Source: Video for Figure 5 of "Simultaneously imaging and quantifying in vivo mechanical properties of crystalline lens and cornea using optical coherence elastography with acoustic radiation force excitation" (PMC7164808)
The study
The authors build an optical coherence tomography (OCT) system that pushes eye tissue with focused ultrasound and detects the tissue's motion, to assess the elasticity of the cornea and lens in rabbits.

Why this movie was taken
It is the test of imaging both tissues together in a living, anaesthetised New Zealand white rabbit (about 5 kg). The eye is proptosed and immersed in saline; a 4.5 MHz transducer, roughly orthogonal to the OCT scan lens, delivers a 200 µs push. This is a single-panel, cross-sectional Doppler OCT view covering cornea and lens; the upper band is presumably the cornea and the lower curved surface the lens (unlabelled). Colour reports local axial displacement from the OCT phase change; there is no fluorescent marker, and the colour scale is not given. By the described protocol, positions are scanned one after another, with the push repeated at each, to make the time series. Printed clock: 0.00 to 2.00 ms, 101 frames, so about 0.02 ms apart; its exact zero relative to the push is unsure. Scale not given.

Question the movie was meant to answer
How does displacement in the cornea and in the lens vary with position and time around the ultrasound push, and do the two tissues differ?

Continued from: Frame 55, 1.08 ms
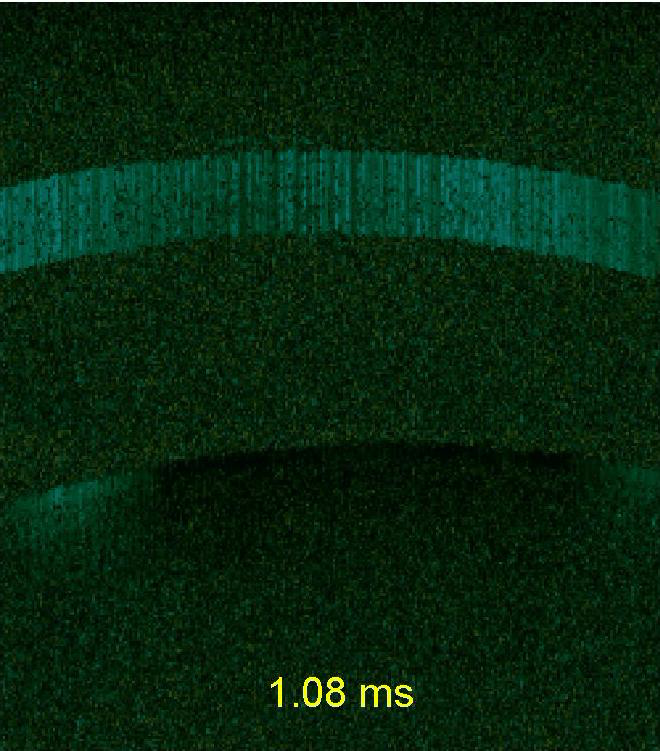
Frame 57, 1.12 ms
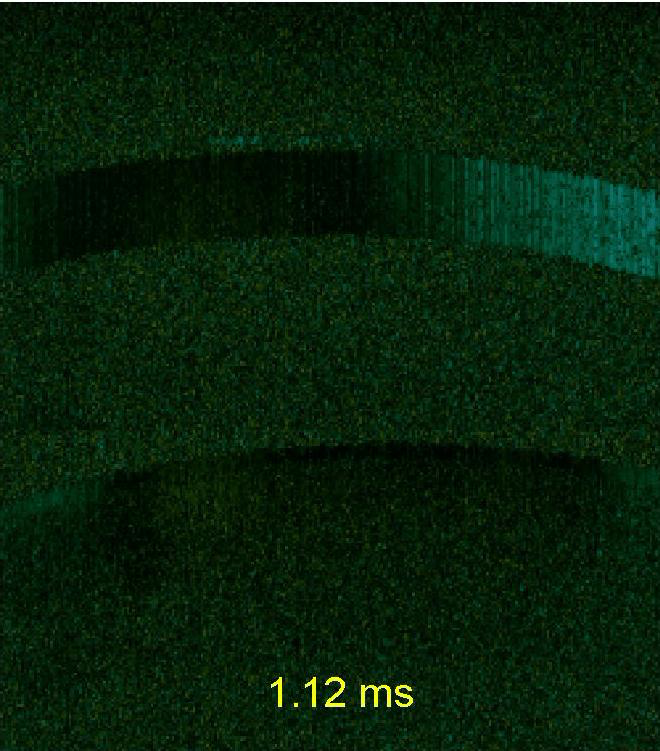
The cornea nears a fourth reversal on its leading side, again starting off-centre. Motion stops first in the paracentral stroma at 1.10 ms, and by 1.12 ms this still zone spreads both ways, through full thickness, to about half the visible width. Faint opposite-sign motion appears within it, while the far flank keeps moving strongly. Repeating this order supports an off-centre bending wave or mixed modes in the pressurised shell. The leading side's intervals between reversals shorten (about 0.26, 0.20, then 0.15 ms), which a single ringing mode would not explain; dispersion or overlapping reflections might.

In the lens, a weak patch with the earlier recoil sign appears beneath the quieted cornea, off-centre and partly where the outgoing lobe had been, while that lobe shrinks toward the periphery. A slow recoil wave following the lobe outward would produce this. The lens centre stayed near zero while the cornea above it went from strong motion to almost none, so a hidden recoil that shared motion merely cancelled is unlikely, although a small shared component may have masked the patch until now.

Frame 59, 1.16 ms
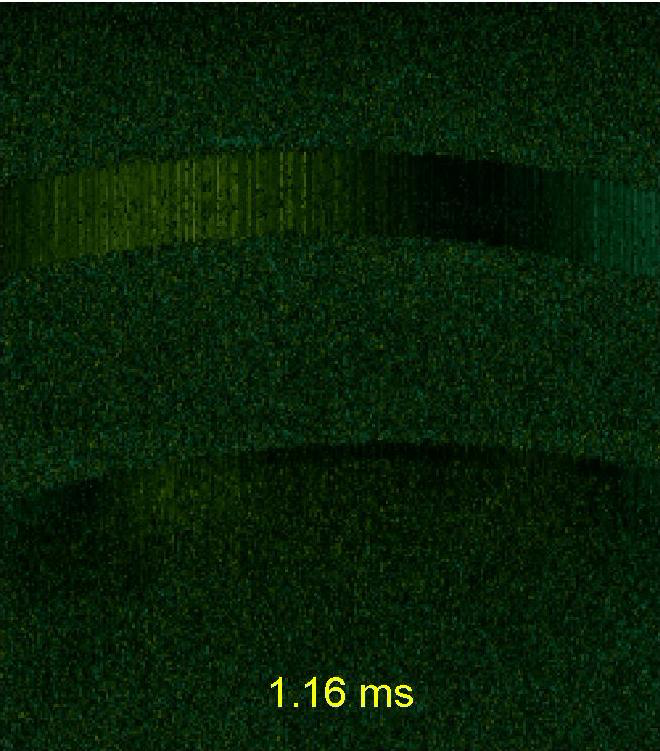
The cornea completes its fourth reversal over more than half its visible width, again from an off-centre start. The faint paracentral motion of 1.12 ms strengthens through the full stroma and spreads both ways: the leading extreme stops by 1.14 ms and then joins weakly, while the still zone crosses about 20% of the field toward the far flank in 0.04 ms. That flank keeps its earlier sign but loses most of its strength. This two-way spread supports an off-centre bending wave or mixed modes; slower decay of one flank alone would not reverse the other.

In the lens, the recoil-sign patch persists, brightens slightly and widens outward, pushing its still zone toward the periphery, as the leading-side lobe fades almost to nothing. A slow outgoing recoil wave in softer cortex explains this shift, though the cornea above now has the same sign, so shared motion may contribute. The lens centre stays nearly still, arguing against shared motion as the only cause.

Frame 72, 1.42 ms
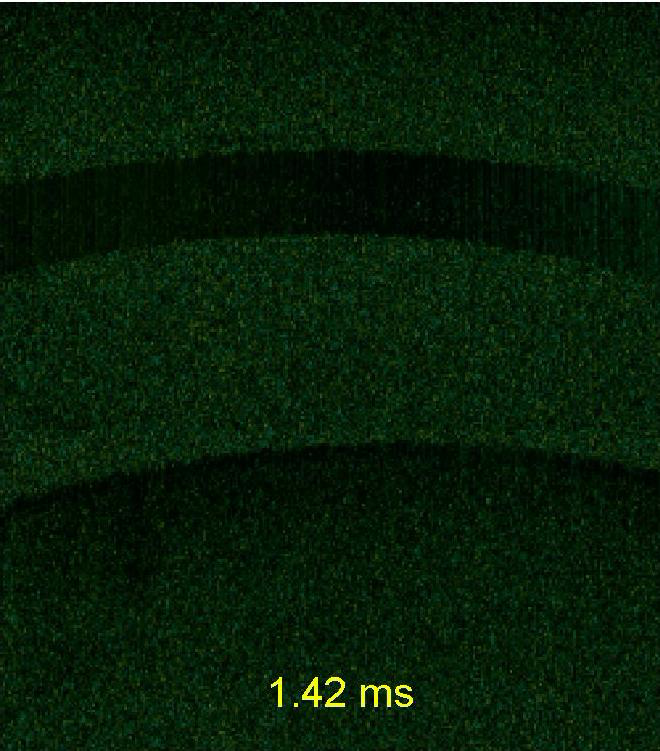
The cornea's ringing dies down after one more clear cycle, while the lens falls quiet before it. The leading flank weakens after about 1.17 ms and reverses a fifth time near 1.22 ms, again paracentrally first. It moves clearly the new way at 1.28 ms, at well under half the strength of the swing at 1.04 ms, then fades to almost nothing by 1.38 ms. A sixth reversal near 1.39 ms leaves only a barely visible tint by 1.42 ms. The far flank follows late, peaking the old way at 1.26 to 1.28 ms and reversing only near 1.34 ms. The last intervals are roughly 0.11, then 0.16 ms, so the shortening continues once more and then ends. Viscous loss in the hydrated collagen matrix, drag from saline and aqueous, and leakage into the limbus probably drain the energy.

The lens patch fades by 1.24 ms. A faint tint of the same sign appears near 1.20 to 1.28 ms beneath the far corneal flank; it could be the other arm of the outgoing recoil wave, or slight shared motion, since the cornea above matches it. At 1.28 ms the rest of the lens is nearly still while the cornea moves. Within this view the cornea rings longer; lens waves may have damped, left the field or dropped below noise.

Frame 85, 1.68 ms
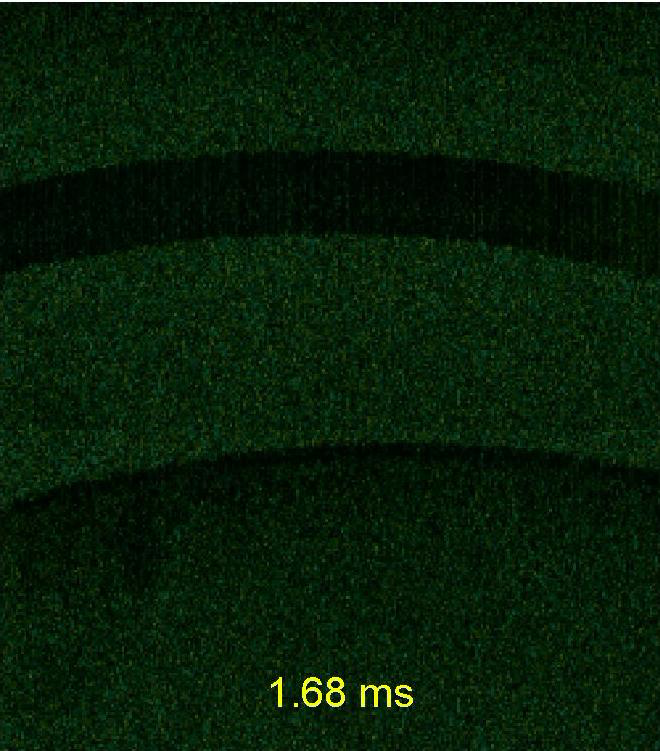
The cornea completes one more weak swing and then turns again, almost lost in the flicker. The motion that was faint on the leading flank at 1.42 ms strengthens through the full stroma to a peak near 1.50 ms, then fades to near zero by 1.60 to 1.64 ms. It starts across that flank without the earlier paracentral lead, and the still zone drifts to the far flank over about 0.14 ms, slower than before. By 1.68 ms only a trace of this swing persists at the far edge, while the leading flank and centre carry a very faint opposite sign, so a seventh reversal has probably begun near 1.66 ms. Longer, slower motion would fit the loss of faster bending components first, with viscous stroma and surrounding fluid draining the rest.

The lens shows no organised motion, even while the cornea swings. A small patch of deeper cortex with low phase noise, probably from stronger scattering, also stays still, so noise alone is not hiding motion there.

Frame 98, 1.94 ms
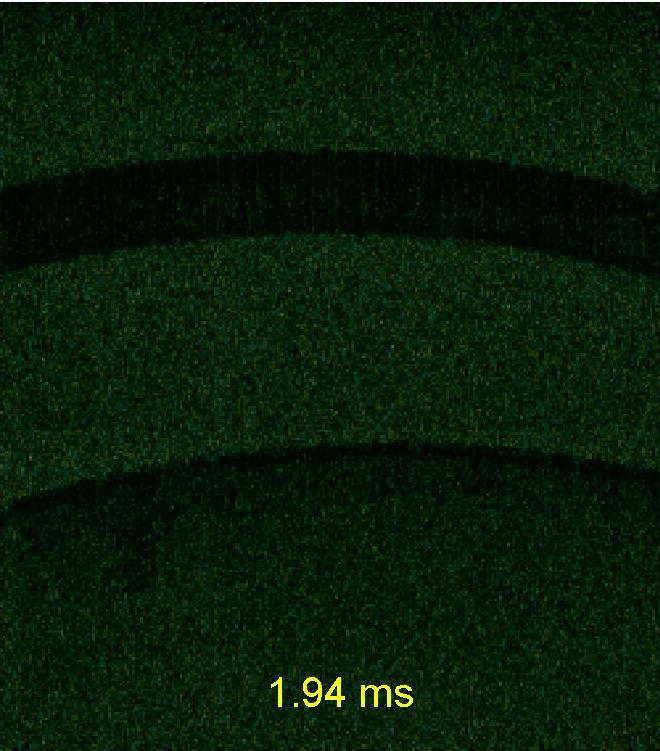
The cornea makes one last faint swing before its motion sinks into the flicker. Its leading flank and centre strengthen from the trace at 1.68 ms, peak near 1.76 ms through full stromal thickness, fade by 1.80 ms and are almost still by 1.86 ms. The far flank stays nearly quiet. The motion is weak, but its sign is opposite to the 1.50 ms swing, which confirms a seventh reversal. Peaks near 1.28, 1.50 and 1.76 ms are about 0.22, then 0.26 ms apart, which supports slower motion outlasting faster bending as viscous stroma and surrounding fluid drain the energy.

The lens shows no matching motion, so shared ocular movement is unlikely to explain this swing. By 1.94 ms both tissues resemble their pre-push state, consistent with largely elastic recovery. If the signal is frame-to-frame phase change, however, it shows that motion has stopped, not that each tissue has returned exactly to its original position.

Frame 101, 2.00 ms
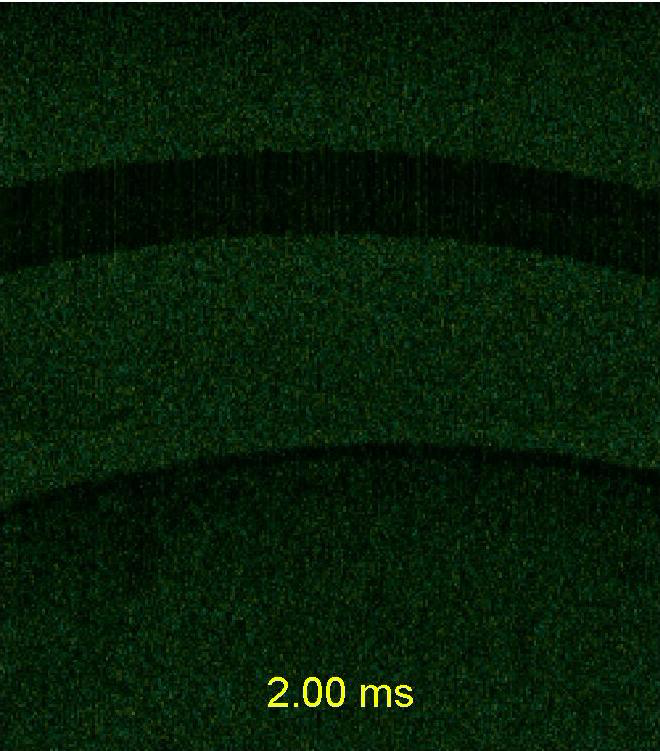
The cornea and lens end the record with no motion clearly above the flicker. In the cornea, faint streaks run through the full stromal depth and are slightly stronger toward one flank at 1.98 and 2.00 ms. Another residual swing would be due about now if the peak spacing near 0.26 ms continued, but these streaks vary from one scan position to the next and do not form a coherent band, so differences between repeated pushes explain them equally well. The lens capsule and cortex show no organised motion.

Across the movie, the lens made a focal response with one clear recoil and slower outgoing waves, while the cornea swung repeatedly as a wide, full-thickness shell. This probably reflects soft, viscous fibre cells under a thin capsule versus pressurised, collagen-stiffened stroma. Different geometry, boundaries and ultrasound loading also contribute, so the contrast alone does not measure their relative stiffness.

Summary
The anterior lens is a soft body of crystallin-filled fibre cells under an elastic capsule; the cornea is a pressurised shell of layered collagen. When pushed, each stores elastic energy, overshoots through inertia and loses motion by viscous damping and spreading. Both were quiet until about 0.34 ms, probably because the clock starts before the push. By 0.40 ms a focal plume moved in the lens, flanked by opposite motion, while the corneal flanks moved across full thickness, starting paracentrally and spreading outward on both sides. From 0.60 ms the lens motion split into two lobes travelling outward under the capsule. Its focus reversed at 0.70 ms, recoiled widely, and was nearly still by about 1.06 ms; a weak off-centre patch of the recoil sign faded by 1.24 ms. The cornea instead reversed repeatedly, near 0.52, 0.76, 0.96, 1.11, 1.22, 1.39 and 1.66 ms on its leading flank, with a faint last swing peaking near 1.76 ms. By 2.00 ms neither tissue moved clearly above noise.

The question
The movie answers this partly. It shows clearly that the tissues respond differently. The lens response is focal, depth-limited and slow to spread, with one clear central recoil (0.40, 0.70 and 0.94 ms). The corneal response is broad, uniform through the stroma, fast and repeatedly reversing, with the two flanks out of step (0.94 and 1.12 ms), and it outlasts the lens motion (1.28 to 1.76 ms). The first corneal reversal travelled outward about three to four times faster across the field than the lens lobes' outer edges. The movie does not give displacement size or direction, because there is no colour scale, nor absolute wave speed, because there is no length scale. Phase wrapping, a small motion or offset shared by the tissues, different wave types and unequal ultrasound loading also prevent a direct stiffness comparison.

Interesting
First, from 0.78 ms the corneal reversals often began off-centre, with one flank leading, although the first swing had spread outward on both sides. This could mean an oblique push, overlapping vibration modes, limbal reflections or regional stiffness differences. I am confident of the pattern, not its cause. Moving the transducer to the opposite side, then varying eye pressure, would help: a stiffness difference should stay with the tissue.

Second, lens recoil appeared near the surface at 0.70 ms and reached deeper by about 0.88 ms. Capsule tension, or stiffness increasing or decreasing with depth, could set this order; in excised pig lenses, removing the capsule roughly halved surface wave speed (PMC10034121). Confidence is moderate to low, since deep signal is weak. Repeating with deeper foci, and in excised rabbit lenses with and without the capsule, would test it.

Third, thin specks just in front of the central cornea kept moving at 0.96 and 1.12 ms while the stroma below was nearly still, following its sign about 0.06 ms late. They could be a mucus or tear-film remnant dragged through the saline, or an imaging ghost. Confidence is low. Rinsing the surface and shifting the OCT reference depth would separate these.

